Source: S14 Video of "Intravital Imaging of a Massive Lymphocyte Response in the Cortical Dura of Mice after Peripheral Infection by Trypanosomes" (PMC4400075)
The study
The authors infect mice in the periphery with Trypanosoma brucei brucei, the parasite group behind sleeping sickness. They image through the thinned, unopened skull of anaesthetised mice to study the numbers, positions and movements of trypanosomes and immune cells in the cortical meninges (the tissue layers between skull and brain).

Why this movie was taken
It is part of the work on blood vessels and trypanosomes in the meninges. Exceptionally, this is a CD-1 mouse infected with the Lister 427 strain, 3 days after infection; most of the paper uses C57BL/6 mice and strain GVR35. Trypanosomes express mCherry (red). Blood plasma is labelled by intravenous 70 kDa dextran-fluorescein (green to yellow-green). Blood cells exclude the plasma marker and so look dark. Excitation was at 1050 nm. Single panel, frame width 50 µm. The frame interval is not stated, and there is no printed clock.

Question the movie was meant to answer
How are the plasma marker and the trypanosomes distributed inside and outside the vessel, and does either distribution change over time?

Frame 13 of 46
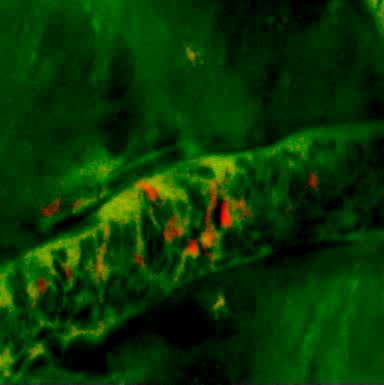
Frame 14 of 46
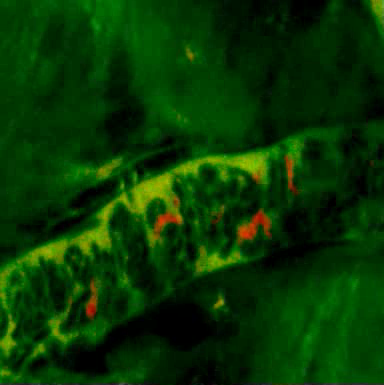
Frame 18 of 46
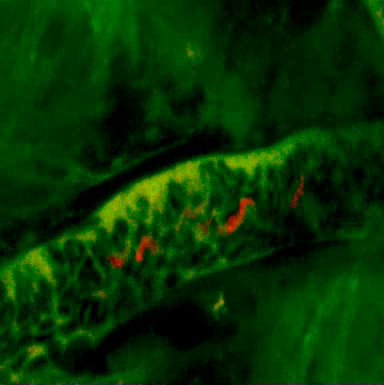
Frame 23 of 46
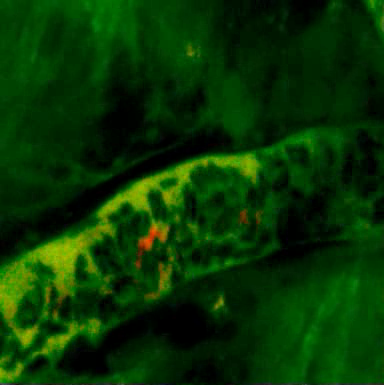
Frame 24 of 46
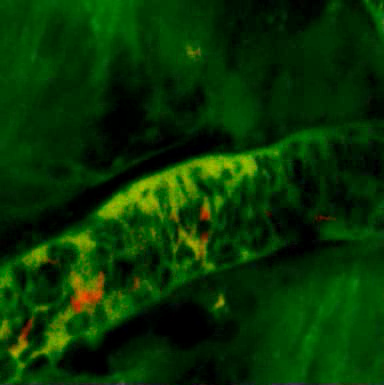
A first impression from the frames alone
Plasma appears outside the same point repeatedly: an intermittent leak or gated branch. Seen: a small dextran spot sits on the outer face at frames 11-12, and the burst follows at frames 13-15. The tissue has cleared of dextran by frame 18. A faint bridge returns at frame 28, the streak brightens from about frame 34, and a branching patch flares at frames 42-44 and partly empties by frame 46. The notes place the episodes within about 2 µm of each other. Inference: a weak point may open, seal and reopen, or a side branch may be perfused intermittently. Dextran does not spread widely, which points to a bounded space such as a perivascular compartment.

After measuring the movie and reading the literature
Vessel wall leaks plasma twice at one spot
In one recording, a blood vessel in the membranes over an infected mouse's brain let plasma out at one tiny point, cleared, and leaked again at that point; the authors had already reported both releases.

The tests that would prove a hole sealing and reopening (an endothelial label, a z-stack, a larger dextran) cannot be run on this movie, so that part is untested. What can be said concerns two episodes at one site, in one vessel of one mouse.

The first reader's observation holds. For ten frames little changes outside the wall. At frames 11-12 a dextran spot about a micrometre wide forms on the outer face. Of 29 wall segments of 1.3 µm, only this one rises clearly (13 SD). At frame 13 plasma spreads along the outside and a red, trypanosome-coloured object lies outside in that frame alone. The dextran has gone by about frame 18.

From frame 28 a thin bridge returns. The same segment has the largest rise of the 29 (28 SD), and its peaks agree with the first spot to about 1.2 µm. It rises with fluctuations to a branching flare at frames 42-44 and partly falls by 46. Against a strictly point-like leak, the first burst and the late flare are both broad.

Whole-field focus drift is very unlikely: fixed tissue moves less than 0.15 px and keeps its pattern and sharpness, while tissue above the site loses its pattern. Local displacement in depth remains possible.

The reader missed that the tissue does not go back. A dark cleft opens beside the wall after the burst, from 0-1 px to 13-31 px wide at x=110-210, with no change at x=250, and it is only partly refilled at the end. Bone second-harmonic signal appears green at this wavelength, so the lost background may be collagen rather than dextran. That escaping fluid parted the layers is inference.

A focal breach that leaked twice is the best explanation. A side branch is unlikely, since no lined lumen or streaming cells are seen and the bridge crosses a gap that widened only after the burst. The cause is open: infection, skull thinning or laser exposure.

The source paper already reports this: one site, a release over about 4 s, a second 16 s later, a trypanosome with the first, and transient opening of the endothelium as a suggestion (Fig 10D-F). Repeated leakage from one point of an inflamed venule is also known in muscle (PMC5976979). No equivalent was obvious in 0 of 3 other movies, a weak test. Only the lasting cleft and slow second rise seem undescribed, from a single event.

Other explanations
1. Side branch perfused on and off, about 0.07. For: narrow neck at a constant place, branching shape. Against: no lined lumen or streaming dark cells seen; the bridge crosses a gap that widened only after frame 13. Not excluded without an endothelial label.
2. Whole-field depth drift, about 0.03. Against: fixed tissue keeps position, pattern and sharpness. Local depth displacement at the site is not excluded and may add to the darkening.
3. Compression or display artefact, about 0.01. Against: 13 and 28 SD at one bin over many frames, off keyframes.
Cause questions, not alternatives to a leak: preparation or laser damage, about 0.4. For: thinned skull, a small scan field, a unique abrupt event, no extravascular trypanosomes reported in other Lister 427 mice at day 3. Against: no burn-like flash seen, flow continues. Filling of a pre-existing perivascular space, about 0.3 as an addition. For: a thin dark line lies there in frames 1-10. Against: it widens strongly only after the burst.

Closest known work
PMC4400075 (source; opened): same movie, same two releases, same explanation. Left over: lasting cleft and slow second rise.
PMC5976979 (opened at passages): two-photon imaging of fMLP-inflamed cremaster venules; repetitive, transient leakage at a consistent point, two events in 16 min, the second about twice as large. Same: local, sudden, repeated leak at one point. Differs: muscle, chemical inflammation, neutrophils, minutes, no parasite.
PMC3432051 (opened at passages): early T. brucei infection, plasma marker leaks into perivascular space and brain tissue at 48 h. Differs: brain vessels; no repeated leak at one point in the passages read.
PMC5595162 (opened at passages): same method; dural vessels relatively leaky; no repeated leak in the passages read.
PMC4737874 and PMC7190919 were seen only as search openings.

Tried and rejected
Whole-field depth drift. Repeated frames: none. Several separate reopenings: the second episode fluctuates but never returns to the floor of frames 18-27. A trypanosome lodged at the leak mouth: red near (145,170) reaches 66, 65 and 126 at frames 37, 42 and 43 and 118 at 44, but it is only a few pixels and 37 is a likely keyframe; left as a lead. Extravasated red cells as the dark bodies above the site: not shown, since collagen loss or shadow would look alike. Wall set inward: the threshold edge moves about 3-5 px inward at x=130-180, but also about 1.5 px at x=60-100, so part may be loss of outside haze; not used as proof. The ring measure in other movies was dominated by parasites and flow, and is not used as a strong negative.

